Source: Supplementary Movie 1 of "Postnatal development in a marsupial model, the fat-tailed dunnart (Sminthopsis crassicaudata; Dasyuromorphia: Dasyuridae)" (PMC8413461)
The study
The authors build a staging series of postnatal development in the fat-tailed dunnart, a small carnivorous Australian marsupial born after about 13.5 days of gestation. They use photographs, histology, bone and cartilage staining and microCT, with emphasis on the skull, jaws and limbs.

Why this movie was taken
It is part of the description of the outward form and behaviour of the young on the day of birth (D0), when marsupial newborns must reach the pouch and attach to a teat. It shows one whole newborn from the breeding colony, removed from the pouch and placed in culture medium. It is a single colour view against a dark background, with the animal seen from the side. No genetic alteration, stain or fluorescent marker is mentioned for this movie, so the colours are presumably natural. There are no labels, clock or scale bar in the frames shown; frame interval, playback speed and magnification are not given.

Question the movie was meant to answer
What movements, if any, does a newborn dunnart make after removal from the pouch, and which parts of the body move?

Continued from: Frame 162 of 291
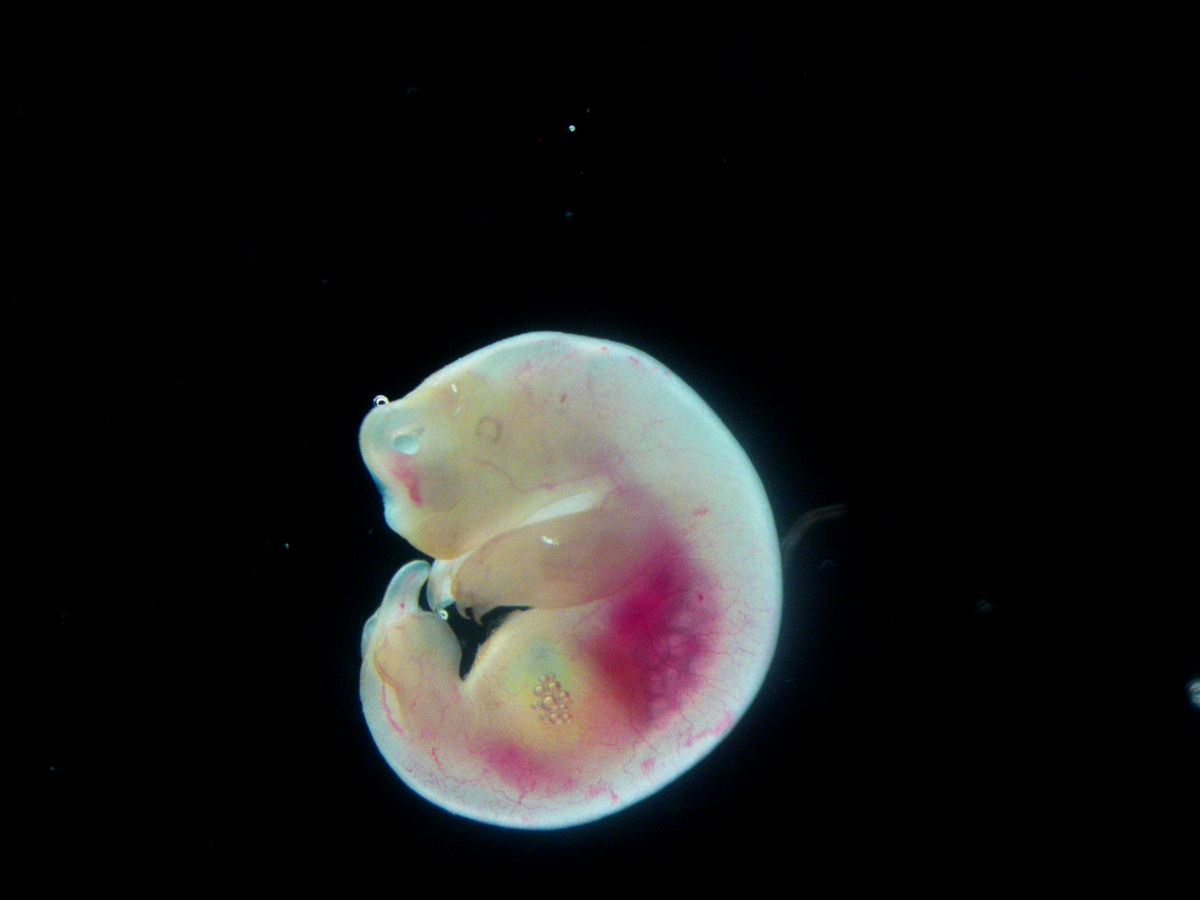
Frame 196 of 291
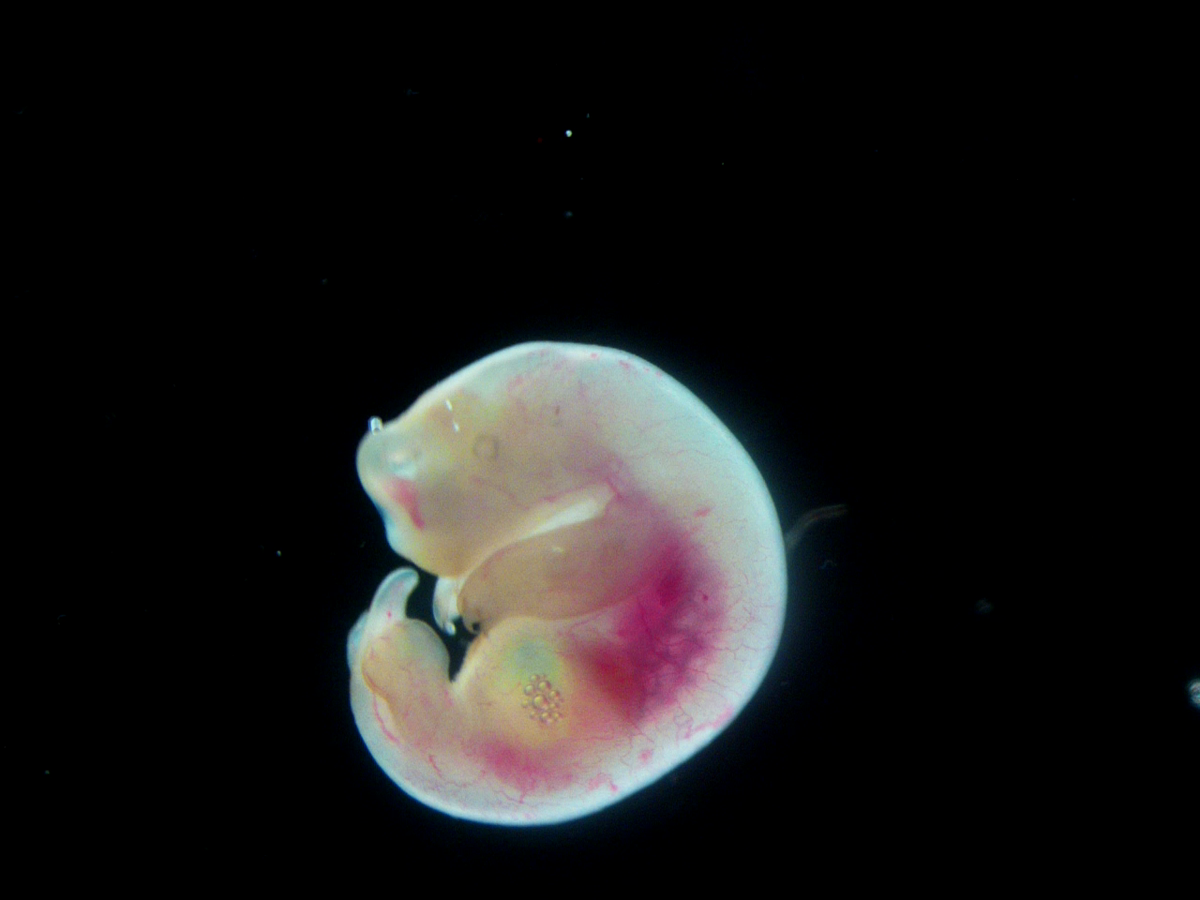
The newborn makes one more small trunk opening, rests, and then begins a larger, more coordinated movement in which the forelimb shifts visibly along with the head and hind trunk. After the rest the abdomen swings forward first and the rump opens away from the jaw; within the next two frames the snout drops furthest, the eye region nearly as far and the crown less, while the vessel behind the neck stays almost fixed. The head therefore flexes on a steady upper trunk. The forepaw moves downward with the chin, and a gap opens between paw and tail. Nearby specks shift only a little, perhaps stirred by the animal.

This fits trunk muscles and neck flexors acting in quick succession, probably through shared spinal and brainstem circuits. The paw may be pushed by the chin rather than driven by its own muscles, and a slight body roll could contribute. No clear climbing stroke or mouth opening is visible.

The heart fills and empties three times, mostly with the body still; the second filling comes early where frames are probably missing. The last emptying overlaps the start of the movement.

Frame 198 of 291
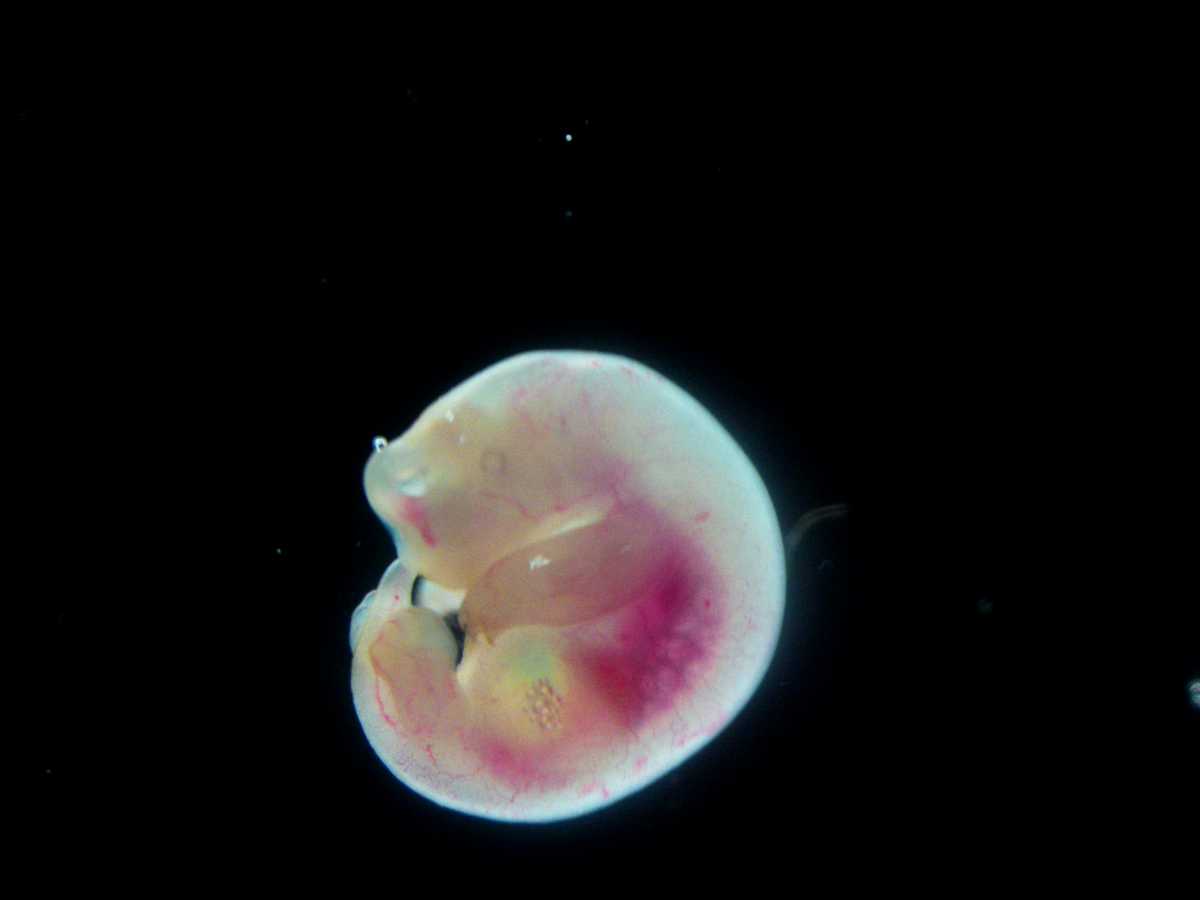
The newborn deepens the coordinated curl: the head keeps flexing on the neck while the hind end now comes up to meet it. Snout and eye region drop through both steps, the crown falls less and the vessel behind the neck barely moves. The tail tip rises until it overlaps the lower jaw, so the gap noted between paw and tail closes again. Opposing motion at the two ends argues against simple drift and fits ventral neck and trunk muscles shortening together, probably driven by linked spinal segments.

The far forelimb spreads toward the tail, and its claws disappear behind the hindlimb. That could include its own muscle action, but chin pressure and a slight body roll could also contribute. The changed outlines of the gut bubbles and the newly exposed part beside the hindlimb favour some roll. No alternating climbing stroke or mouth opening is evident.

The heart's dark pool stays toward the shoulder, with no clear change of phase.

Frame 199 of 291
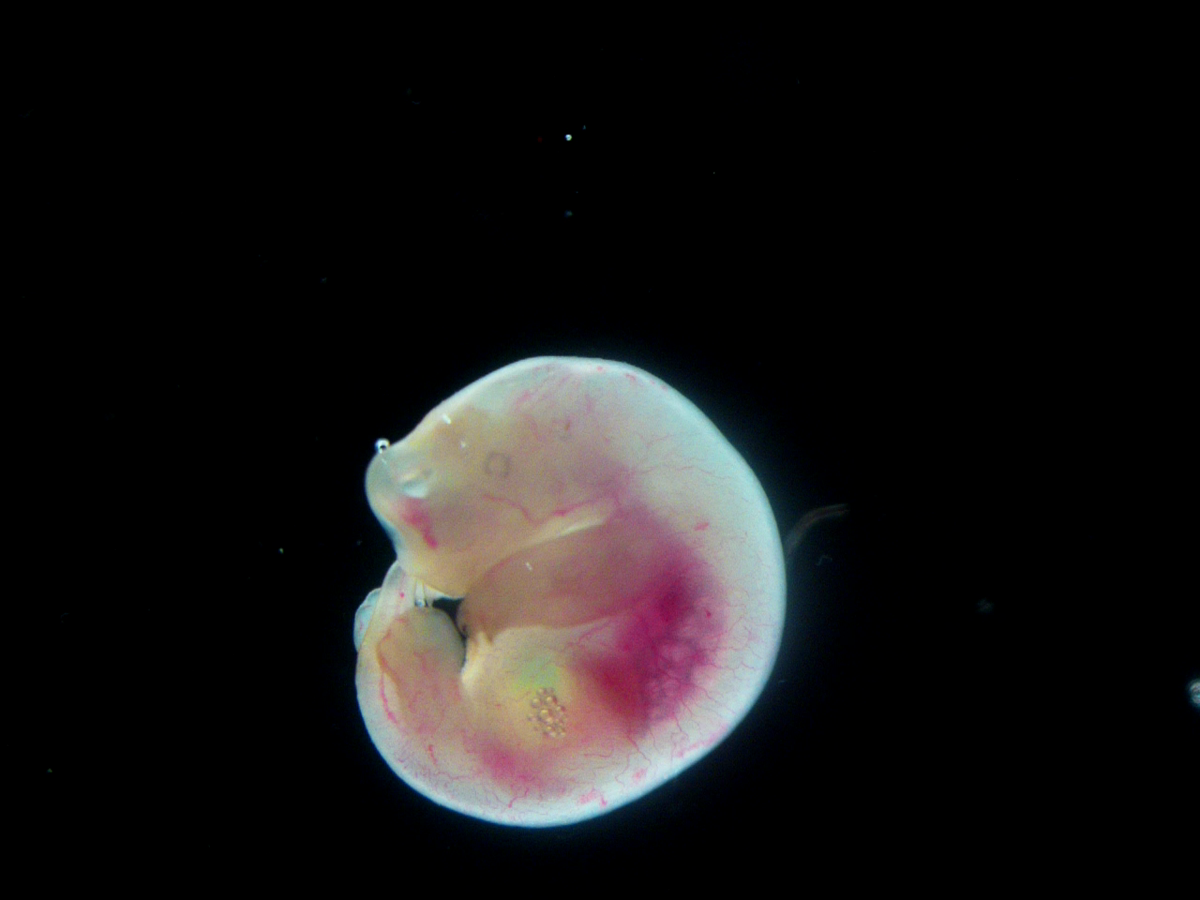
The newborn stops flexing its head and holds the curl, while its trunk rocks slightly around it. The snout keeps its height and the eye sinks a little, but the skin vessel behind the neck and the gut bubbles sink further, and the hindlimb end draws in toward the belly. Nearby specks hardly move. This fits neck flexors reaching the end of a burst while the flexed body rolls and settles, perhaps with some remaining trunk contraction; passive settling alone could explain much of it.

Fine digit or claw tips of the far forepaw now show between the jaw and hindlimb, and the gap beside the near wrist opens. The claws I described as vanishing were therefore probably hidden or blurred. The paw may have shifted with the roll, so this is not clear evidence of a forelimb stroke.

The heart's dark pool stays toward the shoulder, sinking with the trunk. The branching flank vessels look sharper because focus or motion blur improved, so they do not show increased skin blood flow.

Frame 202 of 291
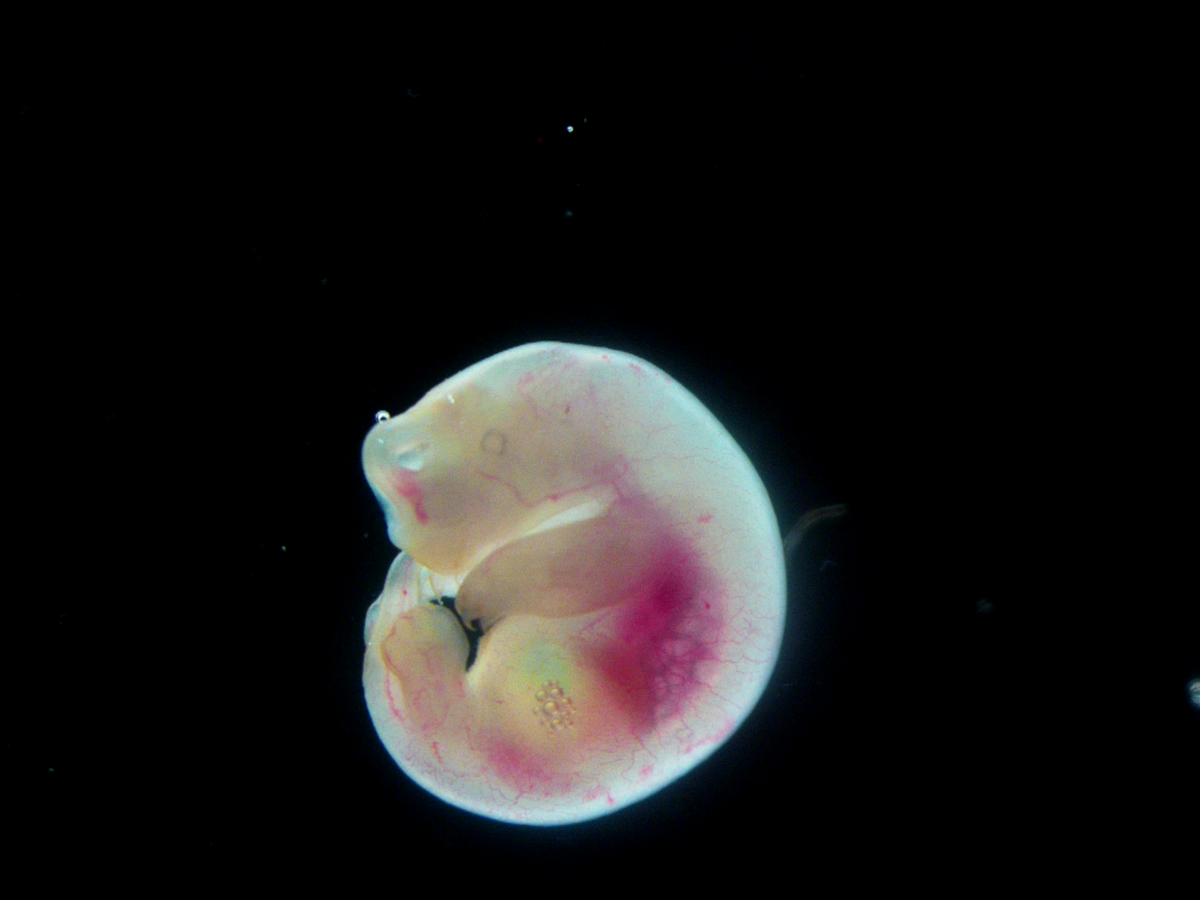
The newborn is now unwinding from the curl, with the head leading. The snout rises by similar amounts at each step, the eye region somewhat less, the crown about half as much, and the vessel behind the neck only slightly. The neck is therefore extending again, and the cleft between jaw and forelimb widens. The even pace fits ventral neck muscles relaxing while elastic tissue recoils, but a weak dorsal muscle contraction could produce the same lift.

The trunk partly reverses its earlier settling: gut bubbles and flank rise a little and the hind end shifts back, probably through uncurling with slight roll. As the chin lifts away, the far forepaw's slender digits become clearer, and the near paw's curved claws separate from the belly. This unloading supports chin pressure as part of the earlier paw displacement, although small digit movements cannot be excluded. No climbing stroke or mouth opening is evident.

The heart's dark pool stays toward the shoulder, so no beat is resolved here.

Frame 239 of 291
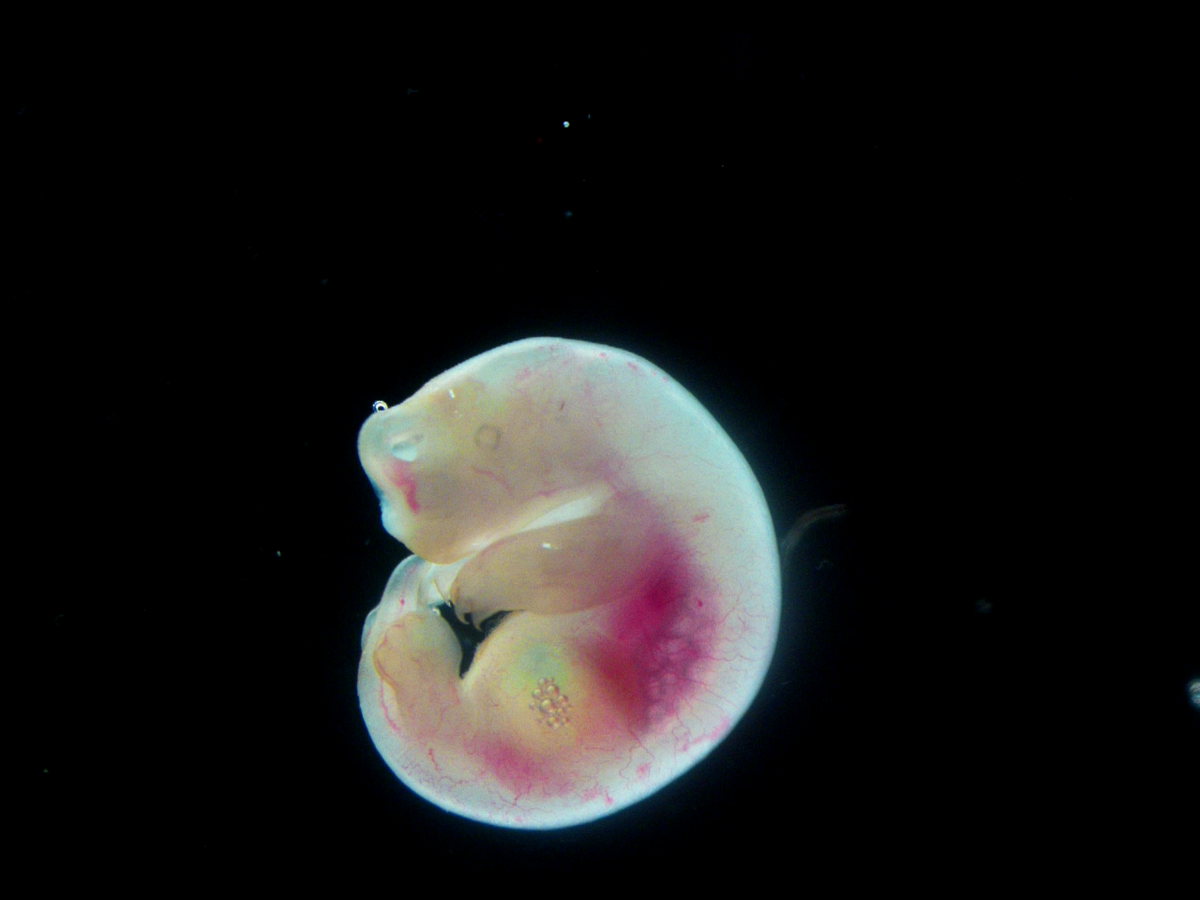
The newborn finishes unwinding in two stages, head first and hind end second, then returns to a long postural rest. The snout makes its last small lift within two frames and then holds its height, but the tail stays tucked up against the jaw and even rises a little further. Then, between one frame and the next, tail and hindlimb drop away from the jaw while the head barely changes; the near wrist swings off the belly and its claws stand free. The curled hind end was probably held by trunk tone or by contact with the jaw and then let go. The heart skips part of its cycle at the same step, so a few frames are probably missing and the release may have been slower than it looks. After that, nothing but the heart moves clearly: claws keep their arrangement, with no climbing stroke or mouth opening. Holding this half-flexed posture probably needs little muscle activity.

The heart fills before the release, again just after it, and once more about 13 frames later. A further filling is starting when the record jumps to an emptied heart. Its alternation therefore persists after the strong curl and without body movement, at a spacing similar to that before. The air sacs show no clear inflation cycle.

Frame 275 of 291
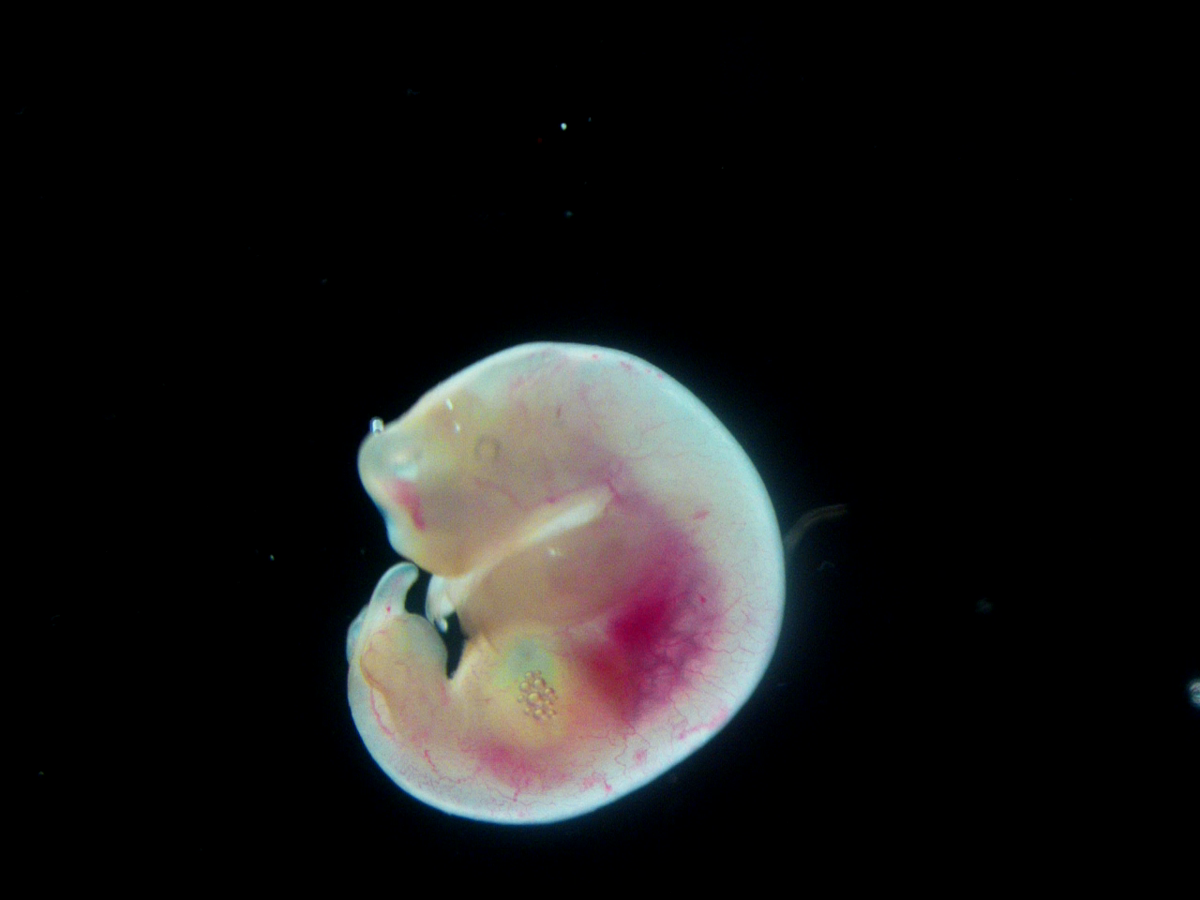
The newborn rests through most of this interval, then begins a second coordinated curl, this time with stronger evidence of forelimb action. As in the first, the hind trunk leads: abdomen and gut swing forward over three frames and the tail separates from the jaw. The head follows, and in the last step the snout drops most, the eye region less and the crown least, while the vessel behind the neck hardly moves. Trunk muscles and neck flexors are probably activated in sequence again by linked brainstem and spinal circuits.

The near forelimb presses down onto the belly, blurring its claws. The cleft under the jaw stays open and the wrist seems to move further than the chin, so chin pressure alone is a poor explanation. Shoulder retractors may be active, though body roll remains possible. One shift is not a climbing stroke, and no mouth opening is evident.

During the preceding rest, the heart's liver-side pool fills three times; the third comes early, where frames are probably missing. It is filled again as the curl gathers pace. With the body so still, these cycles cannot be produced by neck or trunk movement.

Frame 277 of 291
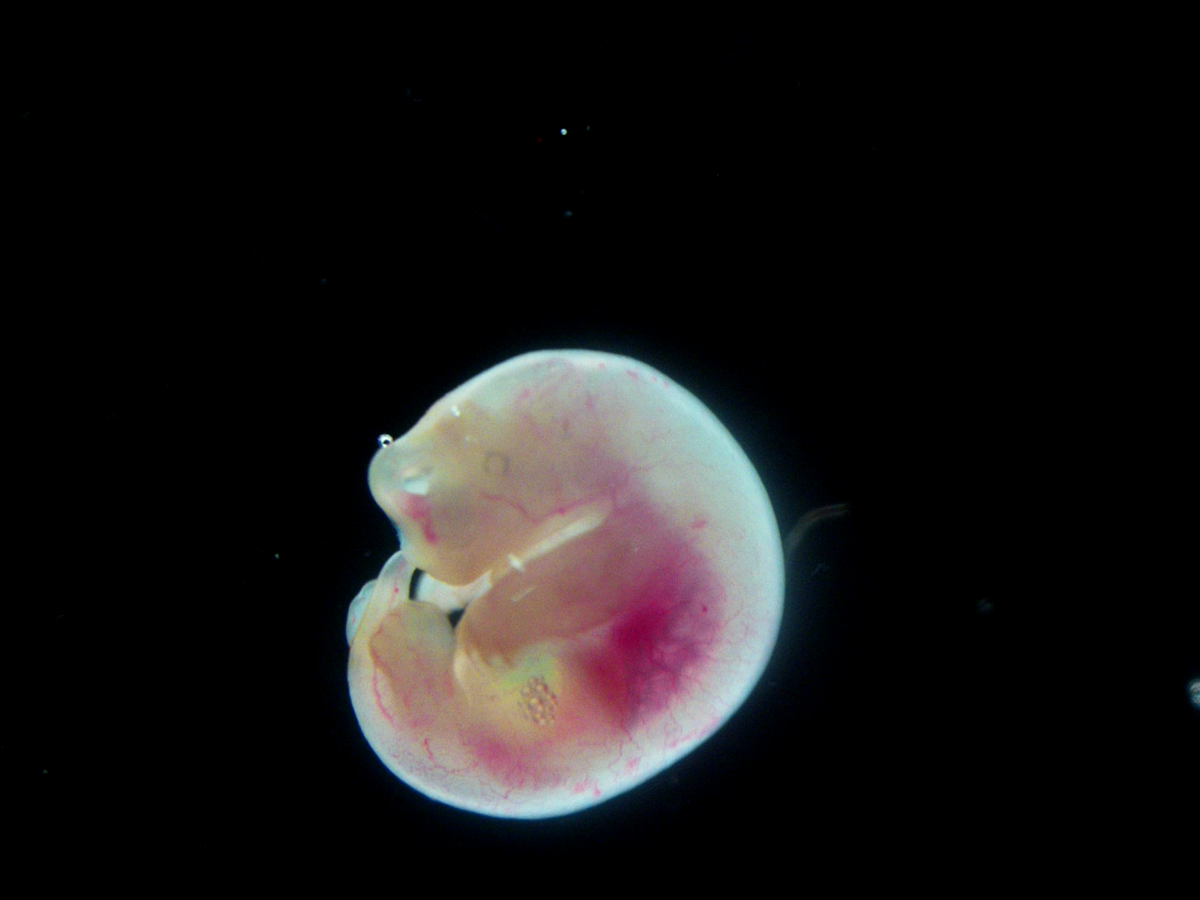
The newborn carries its second curl through to closure, again bringing head and hind end together. The snout drops quickly in the first step and more slowly in the next, while the tail rises until it slips past the lower jaw; the hindlimb closes much of its cleft with the belly. Opposing movement at the two ends repeats the earlier curl, so a shared spinal and brainstem drive to ventral neck and trunk muscles remains likely, with the burst probably weakening or meeting the limit of soft tissue. The vessel behind the neck now sinks too, so slight roll or settling contributes.

The near forelimb keeps sliding over the belly, its claws displayed in a row; they were blurred or turned earlier rather than fully hidden. The far forelimb spreads toward the tail. Shoulder muscles may help, but the closing chin and trunk could push both limbs. No repeated climbing stroke or mouth opening is evident.

The heart's dark pool broadens slightly without a clear change of phase.

